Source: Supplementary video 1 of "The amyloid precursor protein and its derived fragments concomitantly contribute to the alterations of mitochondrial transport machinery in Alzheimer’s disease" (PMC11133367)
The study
The authors ask whether the amyloid precursor protein (APP), known from Alzheimer's disease, and the fragments cut from it affect the proteins that carry mitochondria along microtubules or hold them in place. They use cultured cells, mouse models and human brain samples.

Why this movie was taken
Mitochondrial movement was filmed in mouse embryonic fibroblasts (MEFs) because their mitochondrial network is flat, whereas that of the neuroblastoma cells used elsewhere is too compact to follow. Supplementary video 1 is described as a time lapse of control cells (MEF APPWT) and cells lacking APP and the related proteins APLP1 and APLP2 (MEF APPKO). This file has one unlabelled panel; from the file order it is probably the APPWT control, but this is not certain. Mitochondria are shown in red; the text available does not name the live marker (a mitochondrial red fluorescent protein, mit-RFP, is used in the paper's neurons). There are 18 frames; the time interval is not given. Scale bar 10 µm.

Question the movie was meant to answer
How much do the mitochondria move in these cells, and does this depend on whether APP is present?

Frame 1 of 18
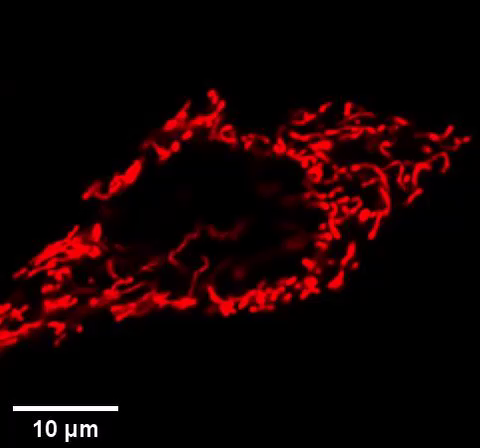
This fibroblast has spread thin, and its mitochondria wrap around a large unlabelled region about 20 µm long, almost certainly the nucleus, and extend into two tapering ends of the cell. A few thin or blurred mitochondria overlap that region, probably running above or below the nucleus.

From other work, mitochondria in such cells travel mainly on microtubules: kinesin-1, coupled through Miro and TRAK adaptors, carries them outward, and dynein brings them back toward the cell centre. Tethers such as syntaphilin, best known in axons, hold them in place, while fusion and fission set their length. The experiment asks whether APP or its fragments shift the balance between carrying and holding, so what matters is how far individual mitochondria move. Microtubules and motors are not labelled here, and the genotype is probably APPWT but unconfirmed.

At the start, the network is mixed rather than fully fused or fragmented. Short rods and dots crowd the nuclear margin, bundles line up along one tapering end, and separate curved tubules spread through the opposite, flatter side. One long, arched tubule there, several micrometres from end to end, is well isolated and makes a good landmark. A single frame cannot show which mitochondria are moving and which are anchored.

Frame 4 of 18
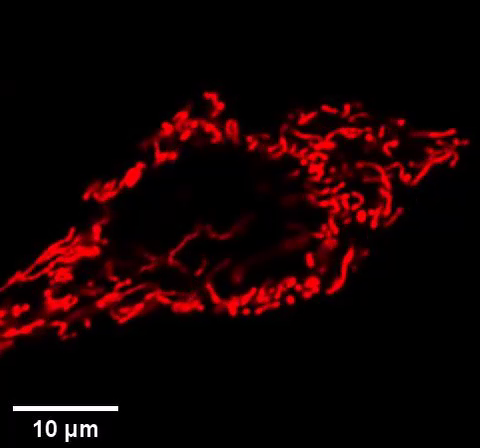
A few mitochondria travel while most only flex or shift slightly in place, so carrying and holding operate side by side in this cell. The clearest traveller is a lone rod at the edge of the flatter side: it slides about 2.6 µm along its own axis toward the arched tubule and cell body, roughly 2 µm of that in a single frame interval, looking stretched midway. Its directed path suggests motor-driven transport, perhaps by dynein, though microtubule polarity is unseen.

Near that side's tip, a sharply bent tubule straightens into a slanting rod and comes into line with the hooked mitochondrion just beyond it, as if pulled along a track; fusion or simple end contact could both explain the continuous line. The tubule above it also straightens, without clearly lengthening. In the opposite taper, a bundle extends about 1.7 µm outward as a thin filament that reaches the edge of the field, so movement is not all inward.

The arched landmark stays put, although its lower end rearranges, and the crowded perinuclear mitochondria mostly keep their positions. That argues against whole-cell drift. Their stability could reflect tethering or simply crowding. One thin tubule over the nucleus is now only partly visible, perhaps through leaving focus.

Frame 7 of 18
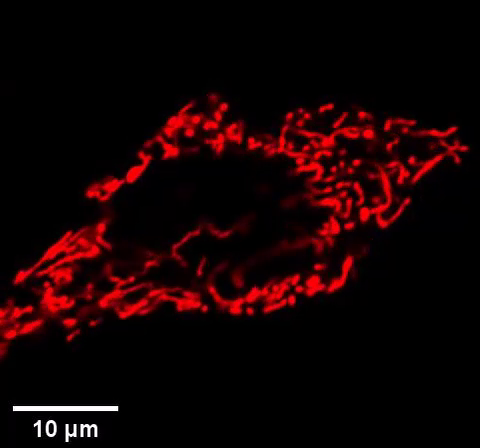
The mitochondria now mainly change shape and partners rather than travel far. The rod that had slid inward halts beside the arched tubule. Its far tip then reaches about 1 µm back outward while its inner end meets the tail at the arch's lower end, so the two look like one hook. The line stays continuous for two frames; brief fusion or simple end contact would look the same without a matrix-mixing test. The arch's curved upper arm fades until it can barely be traced, with a bright dot near its end, more as if it were leaving focus than cleanly cut by fission. A neighbouring curled mitochondrion uncurls into an open arc.

In the opposite taper, the filament that had been extending outward disappears within one frame interval, a withdrawal of at least 1.4 µm that leaves a thickened tip. At the same moment a faint strand about 3 µm long runs from that tip sideways to the next mitochondrial cluster, then fades. The filament may have retracted under dynein pull, recoiled after breaking, or swung round onto the neighbouring cluster. Both ends of the cell thus show reversals, as expected if opposing motors compete. Most tubules along the nuclear margin still hold position.

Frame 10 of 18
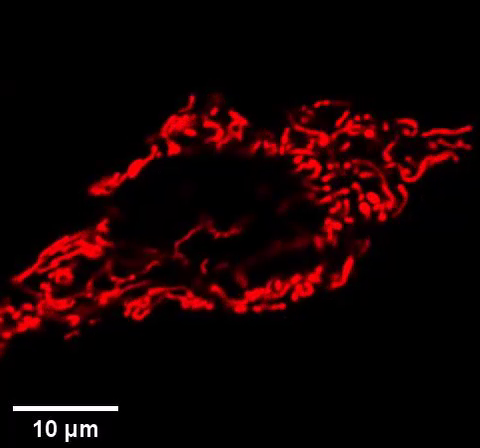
The outermost tubule of the flatter side keeps being carried outward while others bend and coil, so motor forces act on this network without moving most of it far. At the tip, the upper tubule slides steadily outward by about 1.4 µm, its inner end following by roughly a micrometre, as kinesin-driven transport would look. Beside it, a nearly straight mitochondrion coils into a hook and a slanting rod becomes S-shaped. Probably one end is pushed or pulled while another is held, so the tubule buckles.

The rod that met the arch's tail comes away in the first frame of this interval, leaving a small knob on the arch, so that contact did not last. The rod bends into a crescent and slides about 1 µm along the cell's edge away from the knob, partly reversing its earlier inward run. The arch's thin upper arm is again easy to trace.

A second rounded mitochondrion, about 1 µm wide, appears next to an existing one, either by a tubule contracting or by rising into focus. Mitochondria along the nuclear margin rearrange locally but still do not travel.

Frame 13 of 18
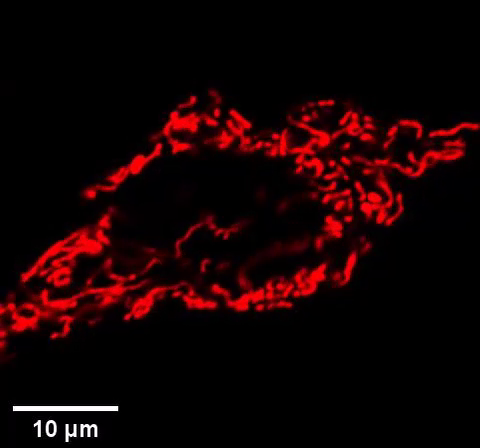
Mitochondria in the flatter side now rearrange their connections more than they travel. The kinked tubule between the arch and the outer S-shaped mitochondrion swings until it lies crosswise, then bridges the two; by the end, the arch's upper arm, the bridge and the S-shaped tubule look like one line, with the arch's stem meeting it in a T. End-to-side fusion by mitofusins and OPA1 could build such a branch, but mitochondria crossing on separate microtubules would look the same. The crescent slides almost 1 µm back toward the arch's knob and meets it only briefly, so contact alone does not prove fusion.

At the tip, the upper tubule advances outward by another 0.7 µm or so and becomes wavy, while the coiled hook behind it opens into a wide arch, as if tension were released or redirected. In the opposite taper, a thin, dim strand brightens until the cluster there and the mitochondria beside the nucleus form one line about 7 µm long, either by joining or by rising into focus. The neighbouring bundle's tip draws back nearly 1 µm toward the nucleus, another reversal. The paired rounded mitochondria persist, and the perinuclear crowd again mostly jostles in place, consistent with anchoring or crowding.

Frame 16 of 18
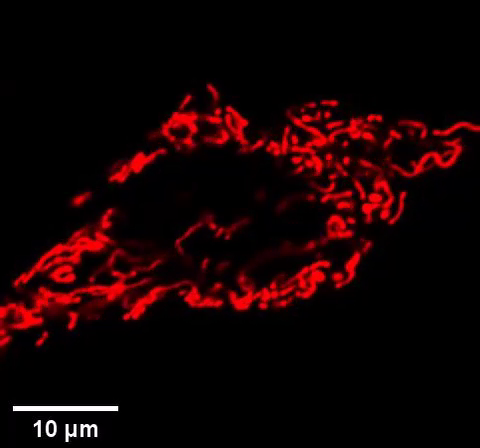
Along the cell's edge some connections come apart while others form, so the network is being rewired rather than simply broken up. At the outer taper, a kinked tubule first separates into two parts; its lower piece moves outward about 1 µm as a short rod, then stops. Soon after, along the nuclear margin, a thin link to a terminal bead disappears while the bead shifts outward by about 1 µm and the stump draws back, leaving a clear gap. Drp1-driven fission, perhaps aided by motor tension on the thin necks, would explain both, although the blurred bead's link may simply have left focus.

The nearby bundle regains almost 1 µm outward, reversing its earlier retraction. On the flatter side, the T-shaped connection no longer looks continuous, favouring crossing or brief contact over lasting fusion. The outer S-shaped tubule bows into a hairpin whose bend becomes continuous with the short strand lying beside it and stays so for three frames; fusion or close overlap would both fit. Beside the nucleus, a compact mitochondrion curls into an arc and then a ring, without travelling.

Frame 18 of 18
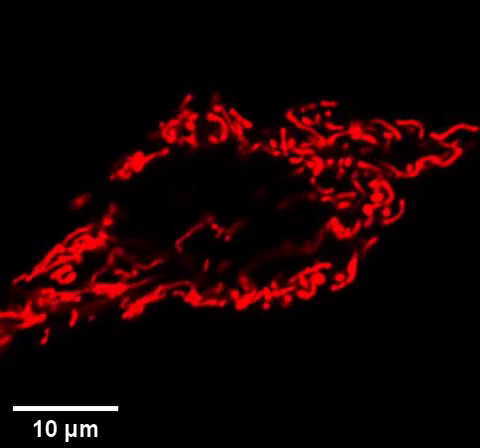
Mitochondria in this cell keep remodelling locally to the end, with little long-distance transport. Beside the nucleus, a ring-like mitochondrion opens stepwise into a wavy strand and then a cup, so it was probably a curled tubule released or pulled at one end rather than a closed ring. Just below it, a short piece beyond a thin neck moves slightly outward and the neck fades. That neck was only ever faint, and the two parts had looked just as separate earlier, so a passing contact coming loose fits at least as well as fission.

On the flatter side, the crescent bends into a J. The upper tubule slips back inward by less than 0.5 µm, reversing its earlier advance, and dips near its inner end until it touches the strand joined to the hairpin, making a new contact that may be fusion or overlap. The arch's upper arm again lines up with the outer tubule, so that contact is intermittent. The freed rod at the opposite taper only turns slightly.

Directed runs of 1–3 µm, frequent reversals and a largely stationary perinuclear population suggest that motors and restraint act together here. Whether APP shifts this balance cannot be judged from one cell of unconfirmed genotype, and without a frame interval there are no speeds.

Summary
In this fibroblast, mitochondria remodel continuously, but few travel far. From other work, kinesin-1 and dynein, coupled largely through TRAK and Miro, move mitochondria along microtubules, while actin and Myo19 can serve short-range movement and anchoring (PMC5793800); none of these is labelled here. Between frames 1 and 4, a lone rod slides about 2.6 µm inward, the clearest directed run; from frames 7 to 10 it slides about 1 µm back. From frames 7 to 16, the outermost upper tubule advances about 2.5 µm outward, its tip leaving the field near the end, then slips slightly back by frame 18. A bundle in the opposite taper extends, withdraws and extends again, as competing motors could cause. Meanwhile, tubules coil, uncurl and buckle, probably because one part is pulled while another is held. Contacts around the arched tubule form and loosen between frames 6 and 18, and new continuous lines appear at both ends of the cell (frames 12–18), so joining is suggested but lasting fusion is unproven. Two separations in frames 13–16 resemble fission, though loss of focus could mimic one. The perinuclear population stays largely in place. Without a frame interval, no speeds follow.

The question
The movie partly answers how much mitochondria move and does not answer whether APP matters. Most of the network shifts only about 0.3 µm over three frames, and fewer than one place in ten shifts more than 1 µm; a minority make runs of 1–3 µm, often pausing or reversing. Frames 1–7 show the inward run and halt; frames 7–16 show the outward advance; frame 18 shows its partial reversal. The network as a whole creeps by no more than about 0.7 µm between frames 1 and 18, so whole-cell drift cannot explain these runs. A companion film in the same format, probably the knockout, shows smaller shifts, about 0.19 µm over three frames, but it is also one cell and neither genotype nor interval is confirmed. The APP effect needs many tracked cells of confirmed genotype, a known interval, and ideally APP re-expression in the knockout.

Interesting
First, a kinked tubule overlying the nucleus stays there from frame 1 to 18 despite having few sharp neighbours, so crowding is an unlikely restraint. It is held only loosely: one elbow shifts by more than 1 µm, and its other half becomes beaded from about frame 9. It may be tethered or lie in a nuclear groove. Its persistence is clear, the cause a guess; z-stacks with nuclear-envelope and cytoskeletal markers would test it.

Second, a ring-like mitochondrion in the taper persists from frame 10 to 18, while another beside the nucleus curls up over frames 14–16 and opens by frame 18, and a third at the nuclear margin is a ring only in the first few frames. Such quick opening favours mechanical coils. Ring shapes are also reported in stressed mitochondria, though after uncoupling most proved to be indented spheroids without a true hole (PMC5762872), so light damage remains possible for the lasting one. I am moderately sure of the shapes. Super-resolution imaging, a membrane-potential dye and lower light doses would help.

Third, the outer tubule becomes wavy as it advances (frames 10–16), suggesting compression between a driven part and a held part. In frog melanocytes, microtubules pass their jitter to mitochondria while actin restricts their motion (PMC10008531), which fits this picture. Confidence is moderate, since it could simply follow a curved microtubule. Imaging microtubules together with mitochondria, with acute motor inhibition, would distinguish these.

